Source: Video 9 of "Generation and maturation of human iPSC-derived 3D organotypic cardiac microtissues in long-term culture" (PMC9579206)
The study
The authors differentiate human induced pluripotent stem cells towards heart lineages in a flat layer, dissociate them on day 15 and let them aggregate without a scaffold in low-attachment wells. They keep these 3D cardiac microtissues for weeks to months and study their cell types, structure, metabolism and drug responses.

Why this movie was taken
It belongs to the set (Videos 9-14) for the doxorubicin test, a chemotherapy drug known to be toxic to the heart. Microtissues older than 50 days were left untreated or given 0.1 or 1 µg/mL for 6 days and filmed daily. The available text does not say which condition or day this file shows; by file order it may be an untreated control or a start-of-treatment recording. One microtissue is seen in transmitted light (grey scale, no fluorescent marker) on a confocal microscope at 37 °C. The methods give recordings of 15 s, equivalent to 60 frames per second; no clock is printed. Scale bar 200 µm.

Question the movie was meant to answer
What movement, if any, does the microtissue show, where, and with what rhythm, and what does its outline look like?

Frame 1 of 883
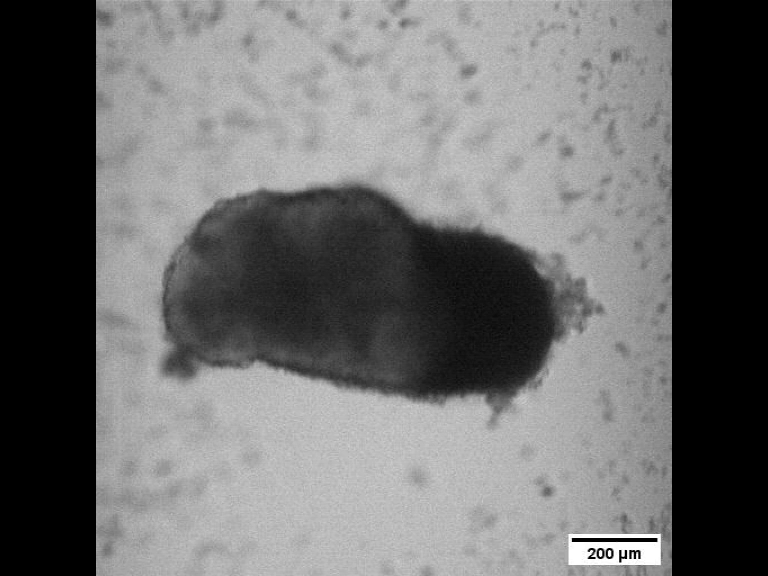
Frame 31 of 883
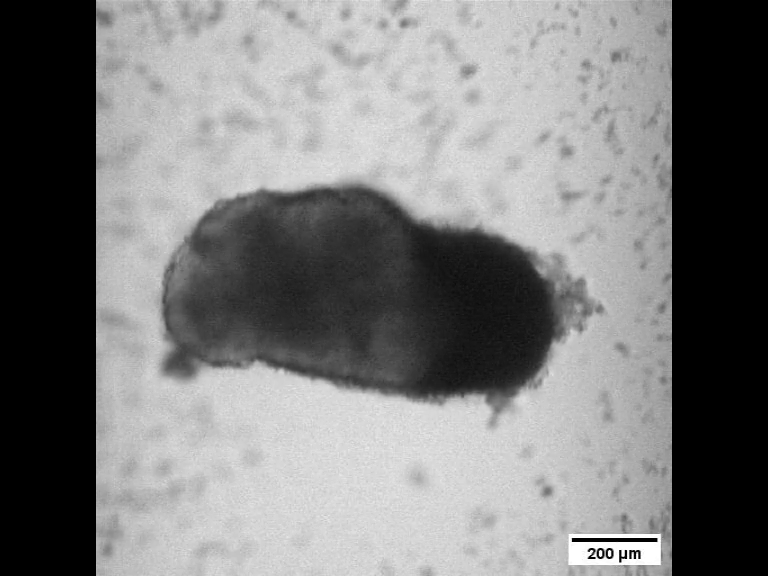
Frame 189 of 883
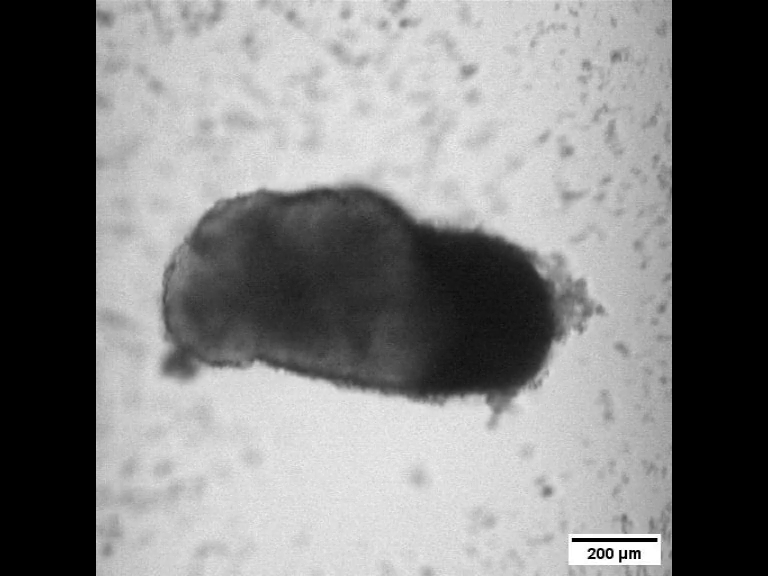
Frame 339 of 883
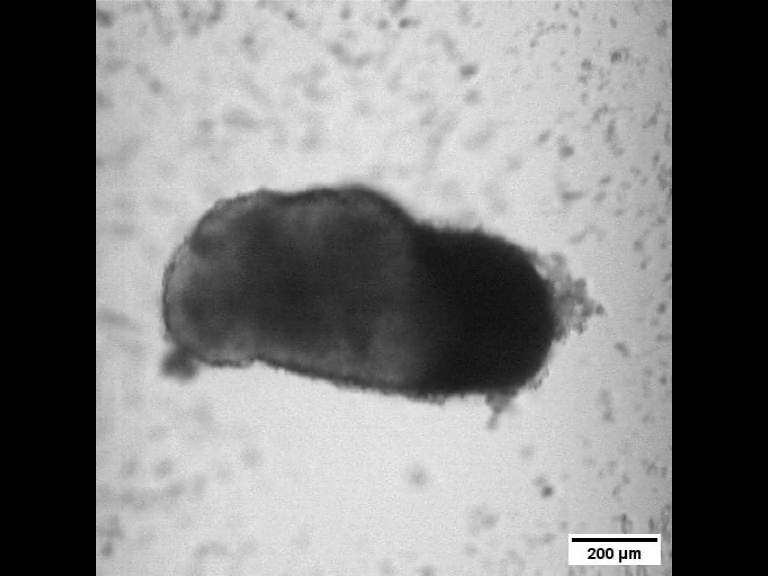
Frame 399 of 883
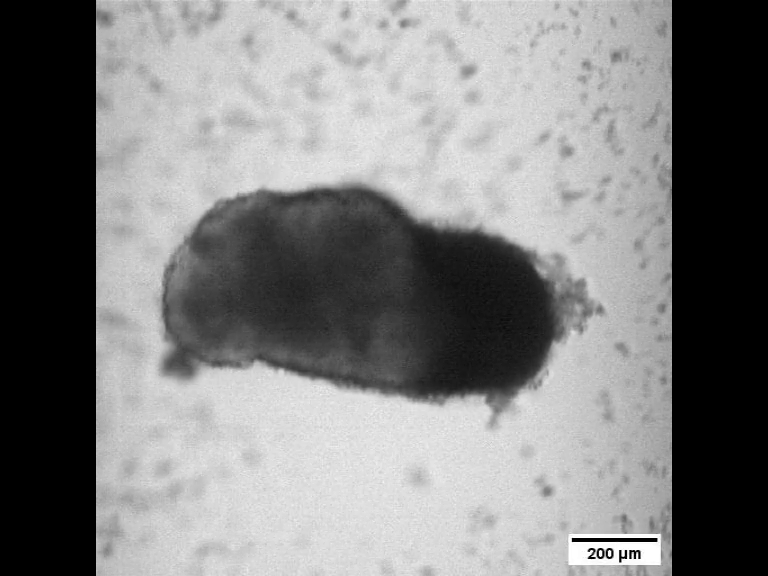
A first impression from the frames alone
Beat timing is regular to the limit of the frame clock, at a round 2.0 Hz. Seen: 30 contractions are spaced by a mean of 30.0 frames with a scatter of about a third of a frame (about 1%), and the kymograph shows no drift, pause or extra beat. Onsets read to whole frames would give about this much scatter by themselves, so true beat-to-beat variability may be smaller than measured. Knowledge: spontaneous rhythm in stem-cell-derived heart tissue usually fluctuates measurably. Inference: one dominant pacemaker may be stabilised by averaging over many well-coupled cells. Alternatively, undisclosed 2 Hz electrical pacing or a frame rate other than 60 per second could explain the round number. My notes put the similar-looking tissue in Video 12 near 110 per minute, which argues against fixed 2 Hz pacing but does not exclude it.

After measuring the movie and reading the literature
Steady heartbeat real; round rate and jitter artefacts
A lab-grown heart tissue beats very regularly at about 118 beats per minute, and both its apparent "exactly 2 per second" rate and most of its apparent 1% timing jitter come from one video frame in every 51 being missing from the file.

The tissue in Video 9 is the untreated control on day 0 of the doxorubicin test, 53 days old. It beats steadily through the movie: 30 contractions, none missed, none extra, about 30 file frames apart. That part of the first observation is right.

The two details that made it interesting do not stand. The scatter is not just whole-frame reading: timed to a fraction of a frame it stayed near 0.4 frame with a repeating long-short pattern, whereas perfectly regular synthetic beats gave 0.03. Its source is the file's clock. Five of five movies of the series, beating at different rates, carry a timing error repeating every 50 frames. Between the same two frames in each 50 the tissue moves on by 0.89 to 1.03 frames too far; this place ranks first of 25 in five of five movies, and the two measurable sites in Video 3 agree. Assuming one lost frame removes 51-84% of the residual variance; a duplicate does not help. Restoring 17 frames to 883 gives 900, the 15 s at 60 frames per second in Methods. Where the frames were lost, in export, publication or the decoding used here, is untested.

Some results were weaker. Rise and decay of each beat shift together clearly in Video 9 but not in Video 13, Video 9's step test is noisy taken alone, and a lamp-ramp check was inconclusive.

On the restored clock the interval is 0.509 s, or 117.8 per minute. Fig 8E shows a mean near 117, and Fig 8D plots what is probably this recording. The other four run at 120, 109, 108 and 103 per minute, and the paper names electrical stimulation only as a future step, so 2 Hz pacing is very unlikely, though no pacing record could be checked.

What remains is regularity: interval variation of about 0.2% in Videos 10 and 11 and at most 0.4-0.6% in Videos 9, 12 and 13, near the measuring floor in most. The method can see irregularity: Video 3 varies by 8.5% on either clock. Published hiPSC clusters average 3%, but slower and over longer recordings, and regular engineered heart tissue is already described. No matched comparison could be run, and nothing here tests a cause; published clusters do not uniformly support averaging over cells.

This is an ordinary steady rhythm with a clock defect that matters to anyone measuring beat variability from these files.

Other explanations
1. Undisclosed 2 Hz pacing, about 2%. Against: corrected 1.964 Hz; the other four Doxo-series recordings run at 120.3, 108.5, 107.8 and 102.7 per min; the paper calls beating spontaneous and names electrical stimulation only as a future addition. For: low variability alone would fit; V10 at 2.005 Hz is close to 2 Hz. No pacing record could be checked.
2. Whole-frame reading error as sole cause of the scatter: rejected, the scatter survives sub-frame timing until the lost frames are restored.
3. Biological 5-beat pattern, about 1%: the period is fixed in frames, not beats, in 5 of 5 movies.
4. Duplicated frames: rejected, no or little improvement, V10 gets worse; step has the sign of a loss.
5. Residual biological variability: possible and not excluded. Corrected SD exceeds the floor in all five, slightly in V10-V12 and about twofold in V9 and V13; negative lag-1 correlation in V9 (-0.72) is as expected from onset-reading error.

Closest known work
Nearest: PMC6773847 (opened): spontaneously beating hiPSC clusters, n = 19, mean CV 0.030 +/- 0.003, SDNN 26 ms, SDSD 11 ms at 1.26 Hz. Same: spontaneous human stem-cell clusters. Differs: slower, electrode recording, longer windows that include drift. Left as new: only the lower 15-s variability, not a matched comparison.
PMC9579206 (source, opened): rate and trace plotted, variability not quantified.
PMC3197640 (opened): engineered heart tissue described as very regular and stable for weeks at 40-70 per min. Same: regular 3D tissue; differs: slower, fibrin-based.
PMC8178324 (opened): clusters were not less variable than the least variable single cells, although earlier work found CV falling with cell number; does not settle averaging.
PMC6403385 (opened): hiPSC-CM aggregates vary considerably.
PMC7928380 (opened): mouse sinoatrial tissue with IBMX, SDNN 0.93 ms at about 100 ms, i.e. about 0.9%.

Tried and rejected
Threshold crossing: SD depends on level. Fine-knot spline: overfitted V12 and V3, discarded there; its call-15 V12 result (CV 20.6%) is a fit failure, since the simple threshold gives 1.6%. Duplicate, half-frame and two-frame slips: all fit worse than one lost frame. Smoother template: V9 floor 0.144 and underestimates large jitter. Sharper leave-one-beat-out template: overestimates 0.3-frame jitter in V9 (0.42 +/- 0.23 for 0.28 true) and underestimates it in V10 (0.237 for 0.286), so V9's value is a rough limit and V10's may be about a fifth too low. Lamp-ramp step: 2.3 at 49-51 but other late steps reach 2.3 too, so not counted as evidence.

